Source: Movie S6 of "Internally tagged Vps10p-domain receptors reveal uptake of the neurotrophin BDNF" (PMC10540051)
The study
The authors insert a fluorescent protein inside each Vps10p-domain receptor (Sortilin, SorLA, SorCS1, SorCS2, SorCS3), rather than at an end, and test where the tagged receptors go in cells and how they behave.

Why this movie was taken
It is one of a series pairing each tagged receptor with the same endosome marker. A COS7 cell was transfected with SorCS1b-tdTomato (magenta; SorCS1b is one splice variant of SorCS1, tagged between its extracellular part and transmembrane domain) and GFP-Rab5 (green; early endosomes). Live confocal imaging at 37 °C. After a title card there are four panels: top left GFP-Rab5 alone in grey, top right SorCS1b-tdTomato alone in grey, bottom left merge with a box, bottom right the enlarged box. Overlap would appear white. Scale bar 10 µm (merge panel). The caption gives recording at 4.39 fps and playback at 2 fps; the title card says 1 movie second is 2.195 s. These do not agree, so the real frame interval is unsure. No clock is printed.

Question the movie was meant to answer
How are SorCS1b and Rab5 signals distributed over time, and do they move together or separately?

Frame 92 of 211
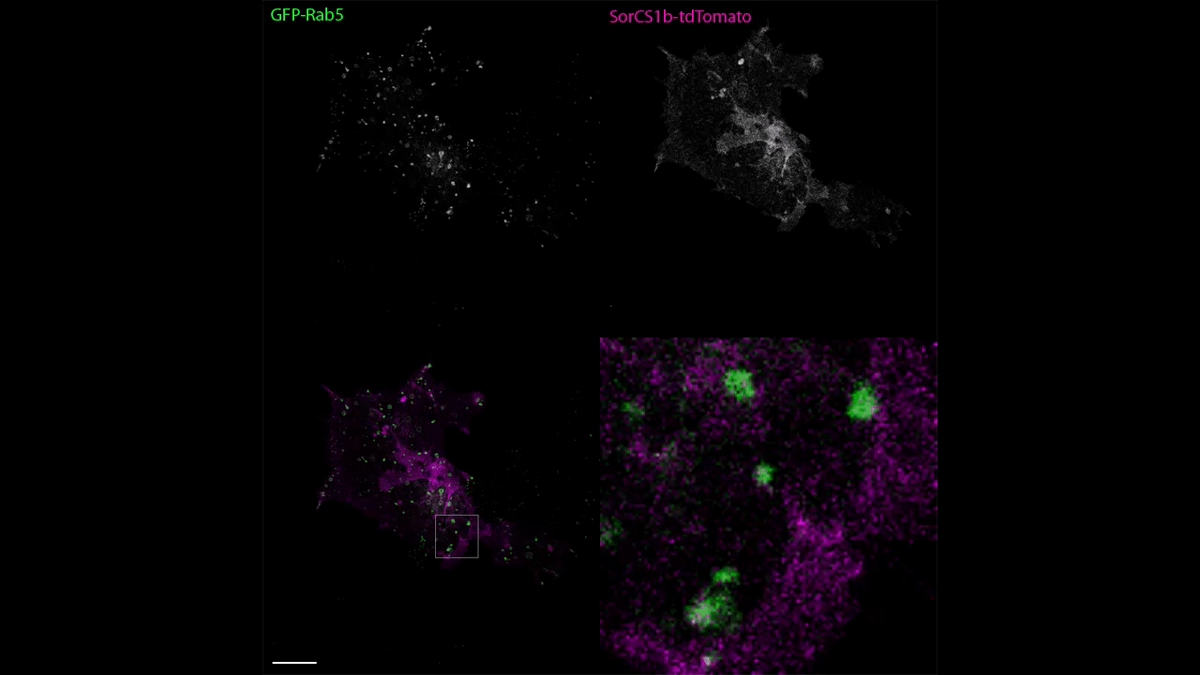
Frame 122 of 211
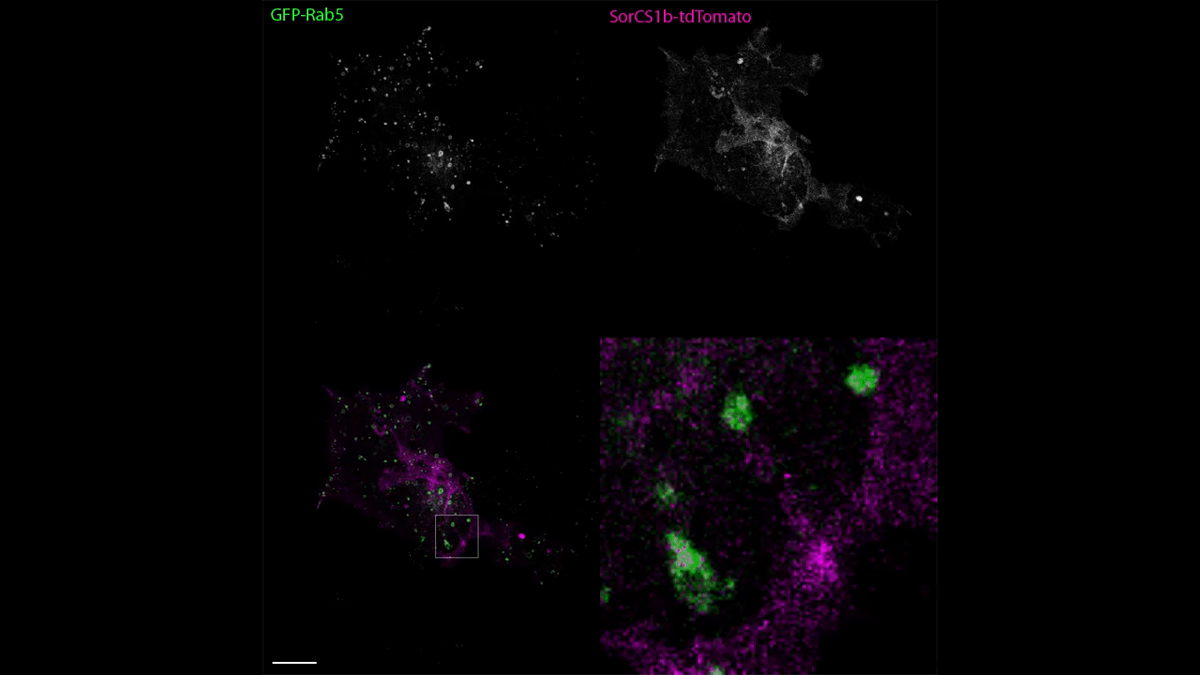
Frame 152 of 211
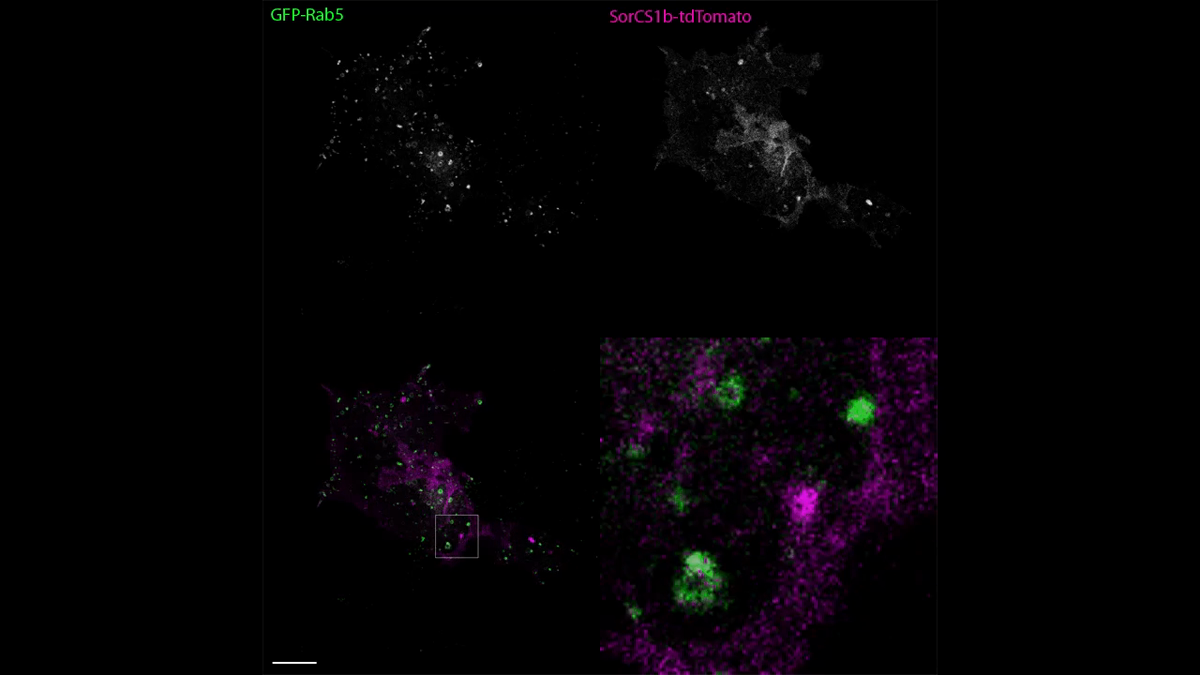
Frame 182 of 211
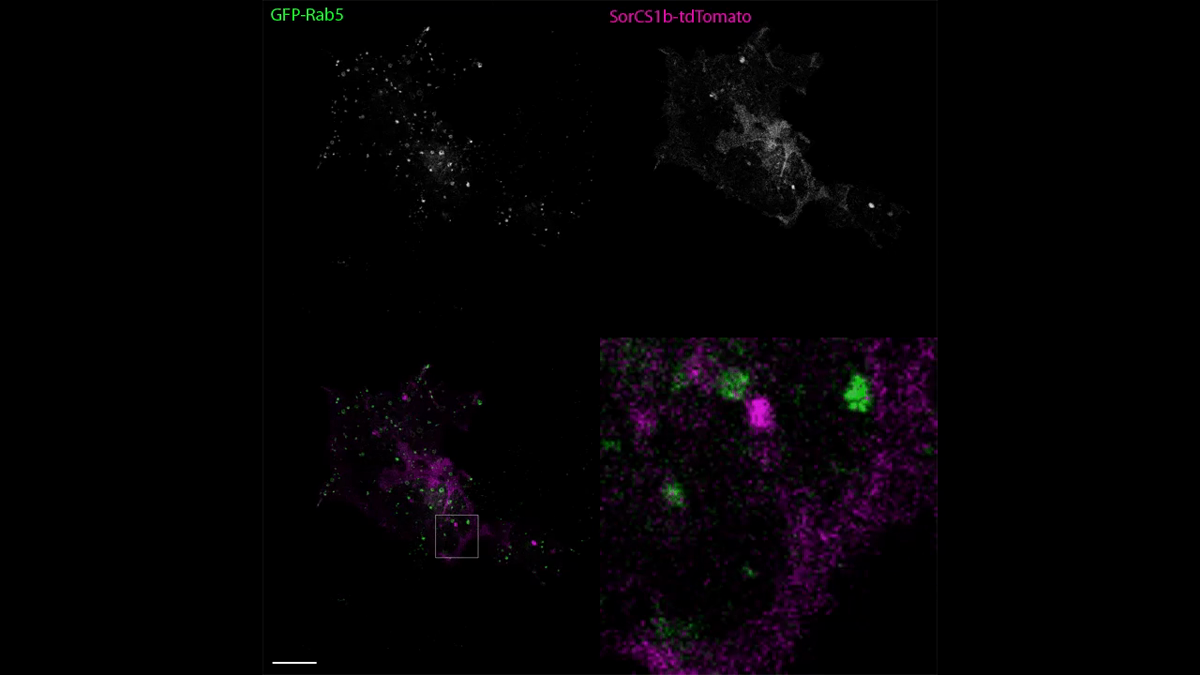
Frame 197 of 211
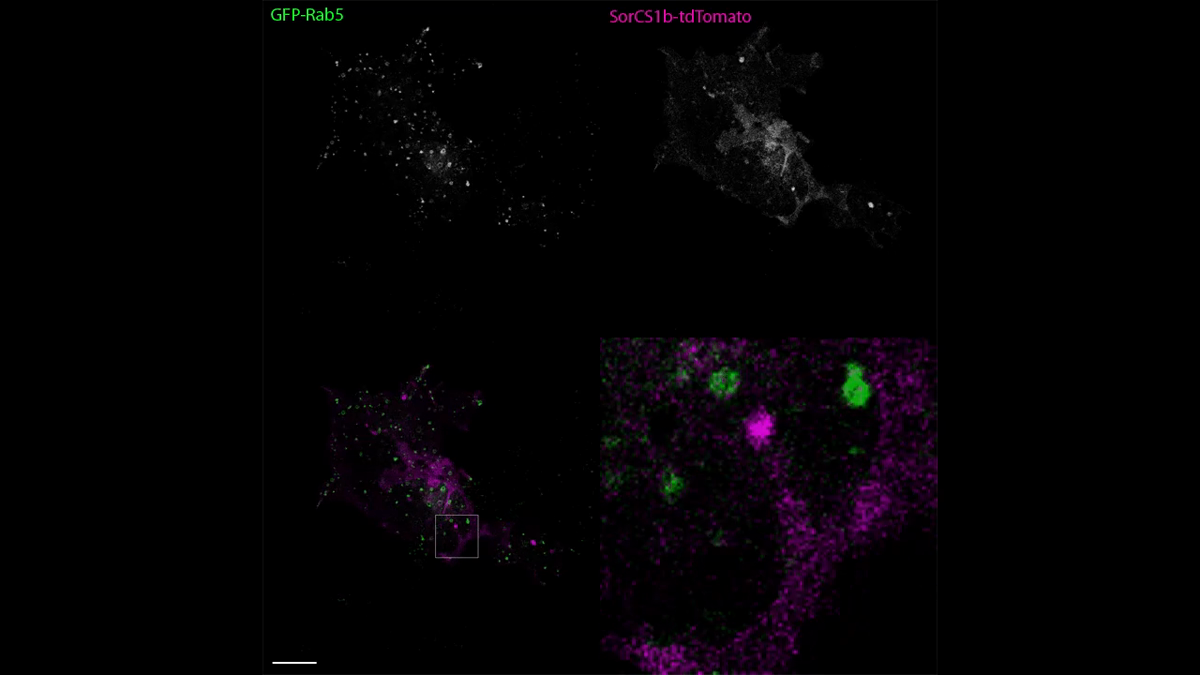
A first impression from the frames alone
The bright SorCS1b carrier follows a line where faint receptor strands lie before and after it passes. Seen: at 79 and 92 the receptor-rich margin tapers into a thin inward tip or strand. At 122 and 141 faint SorCS1b wisps lie inward of the bright patch. The compact body then moves through roughly that area (152 to 182), and faint receptor lies behind it at 182 and again between it and the margin at 197. Inference: the carrier may move along, or draw out, a thin receptor-bearing membrane such as a tubule, tether or narrow fold, and may still be joined to the margin when it stops. Its short backward step at 197 would fit elastic recoil as well as a motor reversal. This is an alternative to a free vesicle on a microtubule, which the notes favoured. The strands are close to noise.

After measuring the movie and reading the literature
Receptor carrier passes near faint receptor patches
In one cell a bright blob of the surface receptor SorCS1b moves inward near faint, broken receptor signal that was partly there before it came, and only the last image shows a continuous faint bridge back to the cell edge.

The decisive tests cannot be done here: there is one optical plane, no membrane or microtubule marker, and one carrier in one inset. The matched test that could be done went partly against the strand.

SorCS1b is a sorting receptor that stays mainly at the cell surface. In this movie a bright, Rab5-poor SorCS1b body leaves the receptor-rich margin and moves inward. The reader asked whether it follows or draws out a thin membrane. The file holds ten distinct images, about 1.1 s apart according to Fig. 5.

Faint receptor near the route before the body arrives is seen, but it is not a firm line. Compared with lines displaced sideways, it is raised in six of seven pre-passage images. When the same ridge search is run in eight other windows, two give ridges as strong, although some windows contain endosomes or gradients. The faint route is also broken: in five of seven pre-passage images most control windows contain a more continuous route. It lies 20 to 30 pixels beside the straight line between carrier positions, and that line itself was at background. A Rab5-positive punctum occupied the same place at 77 and 92, so part of the 'strand' is other traffic.

After passage, one of three images shows a clear bridge. At 197 its weakest point exceeds 281 of 281 control routes and eight of eight windows. At 167 and 182 two and three of eight windows do better. After a rough bleaching correction, the signal in the last image is the highest of the ten; the other two after-images fall within the earlier range. This favours a link formed late, but on one image, and continuity in projection is not a joined membrane.

Recoil is undecided. There is one backward step of 15 pixels. Two Rab5 endosomes make steps of 2 to 27 pixels, so recoil is not needed, but it is not excluded.

In the other SorCS1b movie one inward strand stands out in all ten images with no carrier seen along it. No carrier on a strand was seen in the four movies opened, three of which lack a comparable margin.

The paper reports rare Rab5 overlap for SorCS1b vesicles. Fig. 5 shows only the first four images and ends before the passage. Figs 2, 3, 4, 6 and 8 do not show the event. The nearest paper opened, PMC8203412, describes Rab5-negative tubules travelling inward on microtubules; the compact body here differs.

The simplest reading is an inward-moving carrier near uneven surface membrane. A thin link to the margin remains possible. Fast volumes with membrane and microtubule markers would decide.

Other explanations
(a) Carrier draws out, or stays joined by, a thin membrane, with recoil: about 17%, raised from my first version. For: bridge at 197 beats 281 of 281 routes and 8 of 8 windows; highest normalised signal then; tail at 182. Against: bridge clear in 1 of 3 after-images; faint signal preceded the body; one back step only, 15 px, within the 2-27 px steps of two Rab5 endosomes (18 steps), which are themselves possibly motor-driven and so do not exclude recoil.
(b) Pre-existing tubule, ER strand or chain of puncta guides the carrier: about 13%. For: a Rab5-positive, receptor-containing punctum lay there at 77 and 92. Against: offset from the straight path, broken before passage, shifting by about 20 px. No marker.
(c) Noise and selection of a faint line: about 7%. For: two control windows give ridges as strong. Against: several held-out images peak at the same place. Streak artefacts at 77, 137, 167 are horizontal, unlike the strand; GFP leakage is unlikely because GFP on the ridge is near control except at 92.
(d) Focus change alone: about 3%.

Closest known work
PMC8203412 (opened, passages): nearest. Rab10-positive, Rab5-negative tubules extend from premacropinosomes and move inward along microtubules in macrophages, disturbed by nocodazole. Same: Rab5-negative, surface-derived membrane going inward. Differs: there a tubule travels and the body shrinks in place; here a compact body travels.
PMC10540051 (source, opened): same movie; Rab5-poor SorCS1b vesicles reported, not the path or strand.
PMC7090928 (opened, passages): tubes slide along or are pulled by microtubules, reconstituted; no cargo body.
PMC5603536 (opened, passages): ecto-tagged integrin; retrieved passages not relevant.
PMC9845747, PMC8355319, PMC5537229: search openings only; endosome motors, macropinosome formation, clathrin-independent tubules.
Left as new: one unreplicated SorCS1b example with a bridge in one image. Nothing matching was found in eight searches, of titles and abstracts only.

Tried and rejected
Withdrawn from my first version: 'the strand is real' as a firm claim (matched windows overlap), 'no clear gain after passage' as evidence against drawing-out (last image highest after normalisation), and 'such strands are a normal part of surface-labelled cells' (two cells, one strand each). The endosome step sizes do not reject recoil. Strand exactly on the straight carrier line: rejected. Whole-inset drift or saturation: rejected. Weakest-point measure was chosen after mean brightness proved uninformative; both are reported. Control windows in a check were hand-placed and some contain endosomes. A second bright SorCS1b body in the right process moved about 14 panel px (122-167) with no strand evident, at low resolution. Not possible with these data: volumes, membrane and microtubule markers, nocodazole, laser cutting.

